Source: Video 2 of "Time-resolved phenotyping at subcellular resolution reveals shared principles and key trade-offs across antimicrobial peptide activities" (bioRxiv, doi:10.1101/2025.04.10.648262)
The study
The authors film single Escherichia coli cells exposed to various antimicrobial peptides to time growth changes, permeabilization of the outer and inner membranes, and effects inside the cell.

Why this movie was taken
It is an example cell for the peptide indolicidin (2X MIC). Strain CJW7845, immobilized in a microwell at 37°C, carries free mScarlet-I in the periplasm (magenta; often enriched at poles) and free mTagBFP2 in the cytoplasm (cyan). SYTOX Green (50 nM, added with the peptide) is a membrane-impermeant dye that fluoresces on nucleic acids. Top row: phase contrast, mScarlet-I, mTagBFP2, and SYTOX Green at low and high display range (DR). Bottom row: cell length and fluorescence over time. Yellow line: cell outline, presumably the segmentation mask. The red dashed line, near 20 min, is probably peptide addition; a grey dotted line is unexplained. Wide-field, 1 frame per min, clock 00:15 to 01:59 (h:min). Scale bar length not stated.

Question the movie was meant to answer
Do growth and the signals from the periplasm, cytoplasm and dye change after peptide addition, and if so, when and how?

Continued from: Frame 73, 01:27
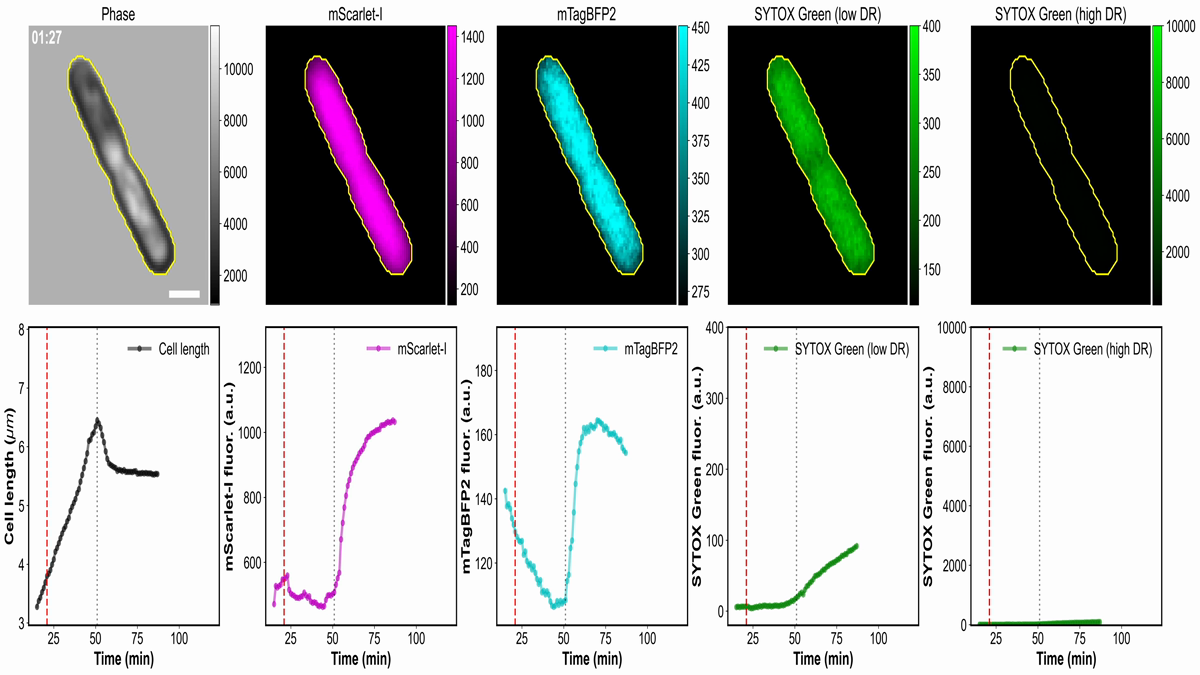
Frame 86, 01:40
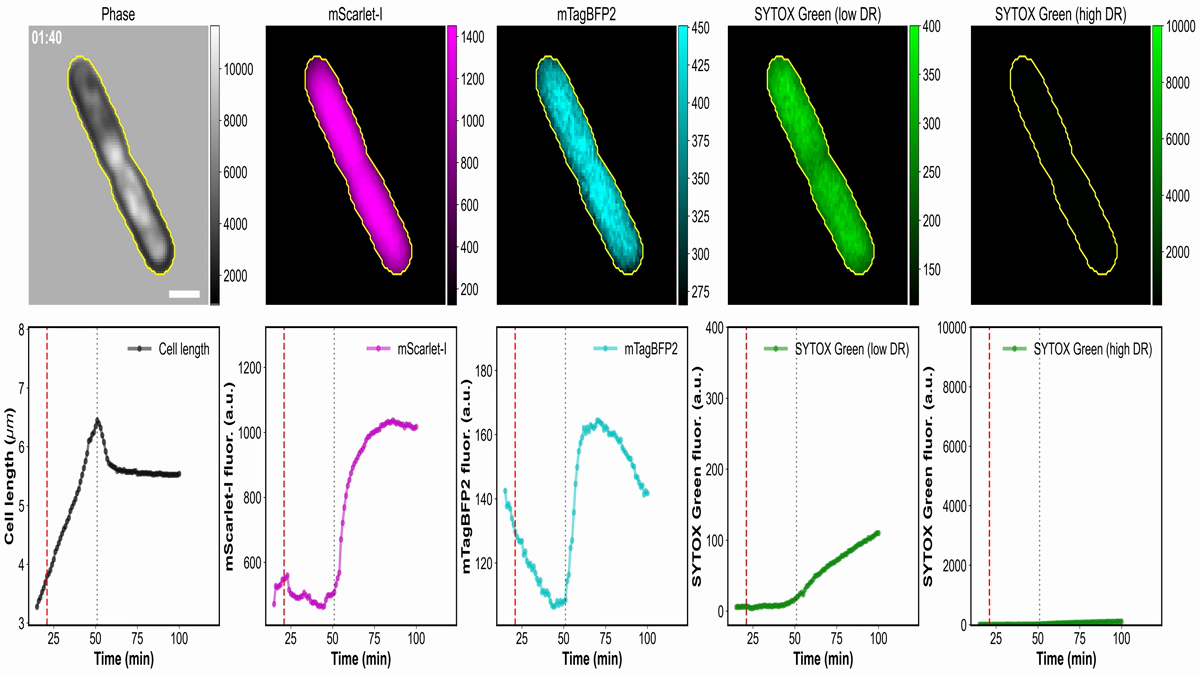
The arrested cell stays in its slow-leak state, and its reporters now show gradual loss of signal rather than a new breach. mScarlet-I stops rising, peaks near 1035 at about 86 min and slips to about 1015, as expected if the maturing pool has run out and bleaching or slow loss is no longer masked.

mTagBFP2 falls further, from about 154 to 142, and dims throughout the cell. That 8% loss against 2% for a similarly sized protein, with length steady near 5.5 µm, favours a reporter-specific cause such as bleaching or proteolysis over escape through a shared envelope hole. A slow leak is not excluded, because the two proteins may differ in location, binding or remaining maturation.

SYTOX Green rises from about 92 to 110, slightly more slowly than before. Dye supply or binding therefore remains limiting, and neither membrane shows a sudden further opening. The phase pattern and waist are unchanged, with no sign of lysis or recovery.

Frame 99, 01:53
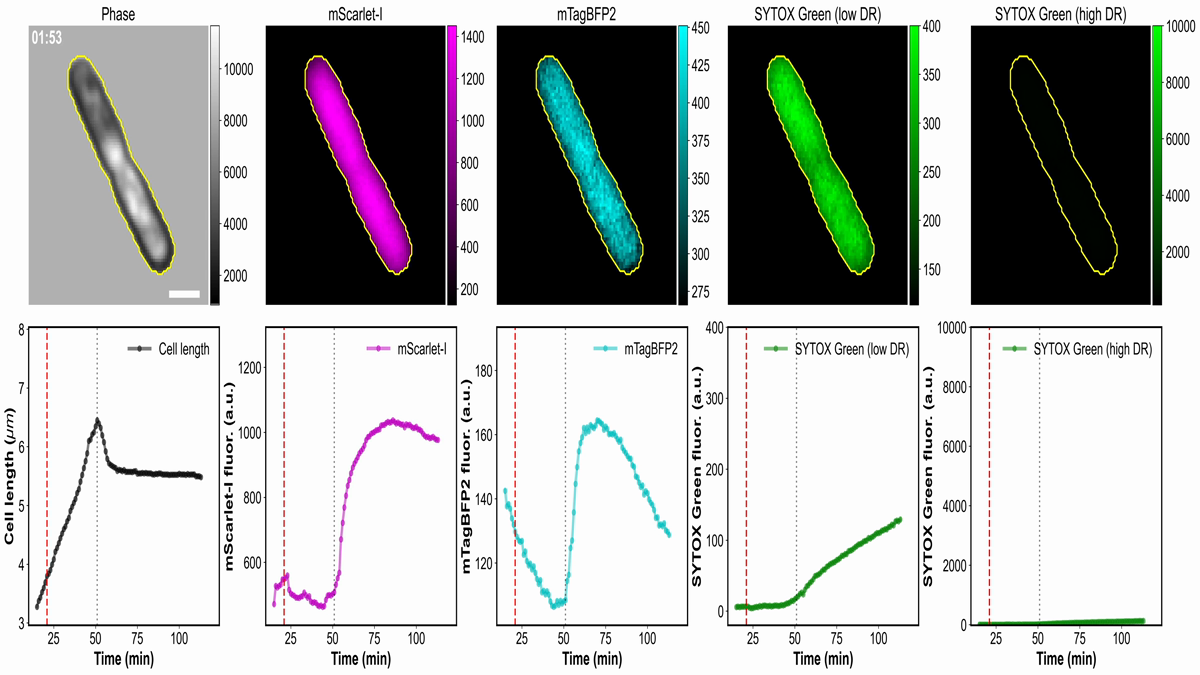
The arrested cell continues its slow decline, with neither recovery nor lysis. Length holds near 5.5 µm, so turgor and wall growth have evidently not returned about 90 min after the probable peptide addition. The pale interior keeps its pattern but has continued to pale by a few percent, so its optical change is creeping on, unless focus is drifting.

mTagBFP2 falls from about 142 to 129, close to its previous fractional rate (about 9% against 8% in 13 min). Such steady decay fits bleaching or turnover without replacement better than a sudden hole, though slow leakage remains possible. mScarlet-I now declines more clearly, from about 1015 to 980, supporting the idea that a continuing rise had masked its loss. Both means stay above their levels at growth arrest, but the cell has since shrunk: its whole-cell mTagBFP2 is now about what it was at arrest, while whole-cell mScarlet-I is still far higher. Most protein is probably still inside.

SYTOX Green rises from about 110 to 128 at an almost unchanged pace. Its rise while mTagBFP2 fades argues against spillover from that reporter. The signal remains barely visible on the high range, so dye access or binding to nucleic acids is still restricted.

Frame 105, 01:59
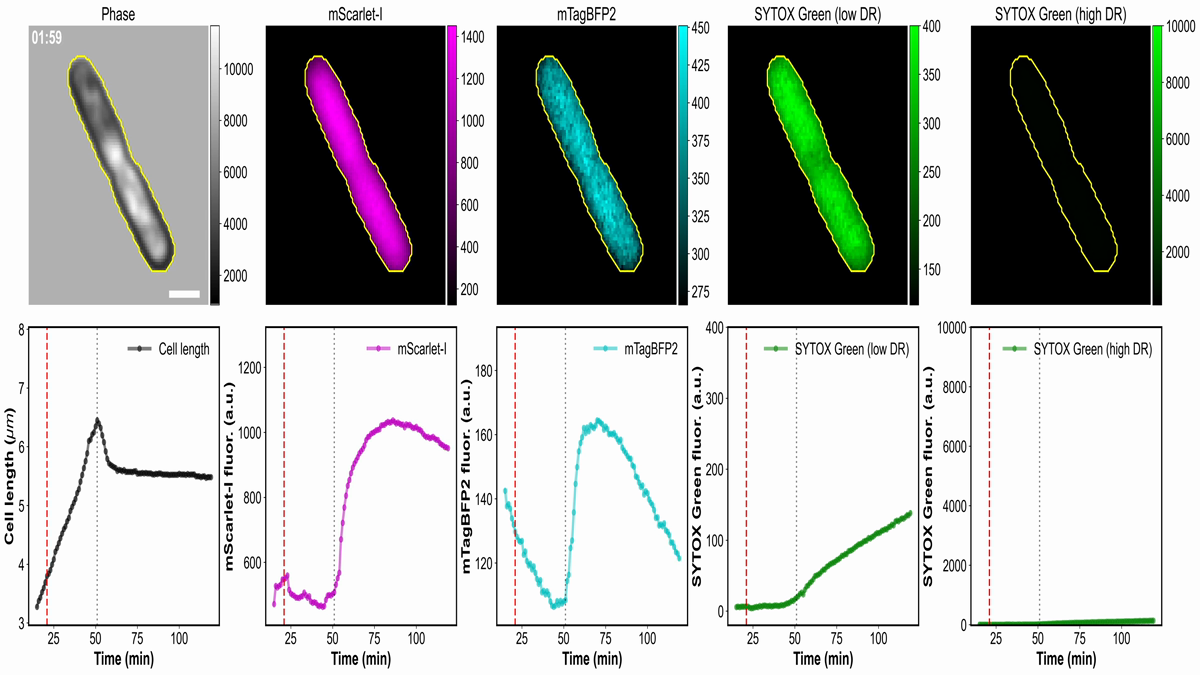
The arrested cell ends the movie still deflated and slowly taking up dye, without recovery or lysis. Length stays near 5.5 µm, and the pale interior and undivided waist persist. mScarlet-I falls from about 980 to 950 and mTagBFP2 from 129 to 121, within the range of rates over the previous half hour, so no new leak for protein is evident. Bleaching, turnover or a slow steady escape remain possible. SYTOX Green reaches only about 138 at its usual pace, showing no new breach to the dye.

Overall, this cell grew for about 25 min after indolicidin probably arrived, slowed as its periplasm rearranged, then stopped and shrank at about 30 min. Periplasmic mScarlet-I redistributed about 4 min later, probably into the cytoplasm, followed by optical paling and a brief quickening of dye staining. Growth failure therefore preceded strong dye staining. Both mean signals remain above their levels at arrest, although in the smaller cell whole-cell mTagBFP2 is about 8% below. Lost turgor and a partly opened inner membrane inside a still-restrictive outer membrane could explain this, but peptide competition for nucleic acids could also keep staining low.

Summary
An *E. coli* cell grows by building wall under turgor, which depends on an energized inner membrane. This cell grew from about 3.3 µm at 00:15 to 6.45 µm at 00:51. The dye background stepped up by 00:23, so indolicidin, added with it, probably arrived then; growth continued for about 25 min, slowed from about 00:47 and stopped at 00:51. The cell then shrank to about 5.65 µm by 01:01, as expected if turgor fell and the stretched wall recoiled. By 00:54 the polar periplasmic pools had enlarged. Within the next minute, mScarlet-I left the poles and its profile inverted from edge-bright to axis-bright, probably by entering the cytoplasm through an opened inner membrane. From 00:56 the phase-dark interior paled, quickly at first and then slowly to the end. Neither fluorescent protein was lost in bulk: mean mTagBFP2 peaked near 70 min and mScarlet-I near 86 min, then both declined slowly. SYTOX Green rose fastest at 00:55 to 01:01, then gradually to about 138 by 01:59, with neither lysis nor recovery. A cecropin A-treated cell in the same study lost both proteins within about 2 min and reached about 7000 in SYTOX Green while staying phase-dark, so bulk protein loss and dye flooding would have been obvious here.

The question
Yes, all four readouts change, but the movie answers only partly. Timing is clear for this cell: mScarlet-I shifts and growth slows at 00:45 to 00:47, growth arrests at 00:51, shrinkage follows by 00:54, mScarlet-I redistributes between 00:54 and 00:55, and both protein signals rise steeply until about 01:01. SYTOX Green edges up from about 45 min, before arrest, roughly doubles its rate just after mScarlet-I relocates, then climbs slowly without flooding the nucleoid. A slight dye leak may therefore precede arrest, while substantial staining does not. The mechanism is less clear: inner-membrane opening is inferred from mScarlet-I position, and weak staining could reflect limited entry or blocked binding. Without an untreated cell, the movie cannot by itself assign causation to indolicidin.

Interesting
1. Both proteins brighten after growth stops: mean mScarlet-I roughly doubles and mTagBFP2 rises by half. Shrinkage explains part, since whole-cell signal rises less (about 70% and 25%). Late maturation may contribute, but mScarlet-I rises with a half-time near 6 min, faster than its reported 36 min maturation, and its pKa near 5.4 leaves little room for pH (PMC7001971). The rise is clear, its cause uncertain. Test with translation blocked, oxygen measured and focus tracked.

2. Growth slows and the periplasm rearranges several minutes before mScarlet-I enters, and polar pools enlarge just before. The cytoplasm may shrink away from the wall before its membrane opens to protein, perhaps through early ion loss. The sequence is clear in this one cell; the cause is moderately uncertain. Test with faster imaging of an inner-membrane marker, a voltage reporter and varied osmolarity.

3. The interior pales while proteins stay and SYTOX Green remains weak, the opposite of the cecropin A cell. Small molecules may leave through an envelope that still restrains proteins and dye, or indolicidin may bind throughout the cytoplasm, altering its optics and occupying nucleic-acid sites; in other work LL-37 reaches about 90 mM inside permeabilized *E. coli* (PMC6338858). Confidence is low. Test with quantitative phase imaging, deliberate permeabilization afterward, and SYTOX Green competition against indolicidin on purified DNA and RNA.

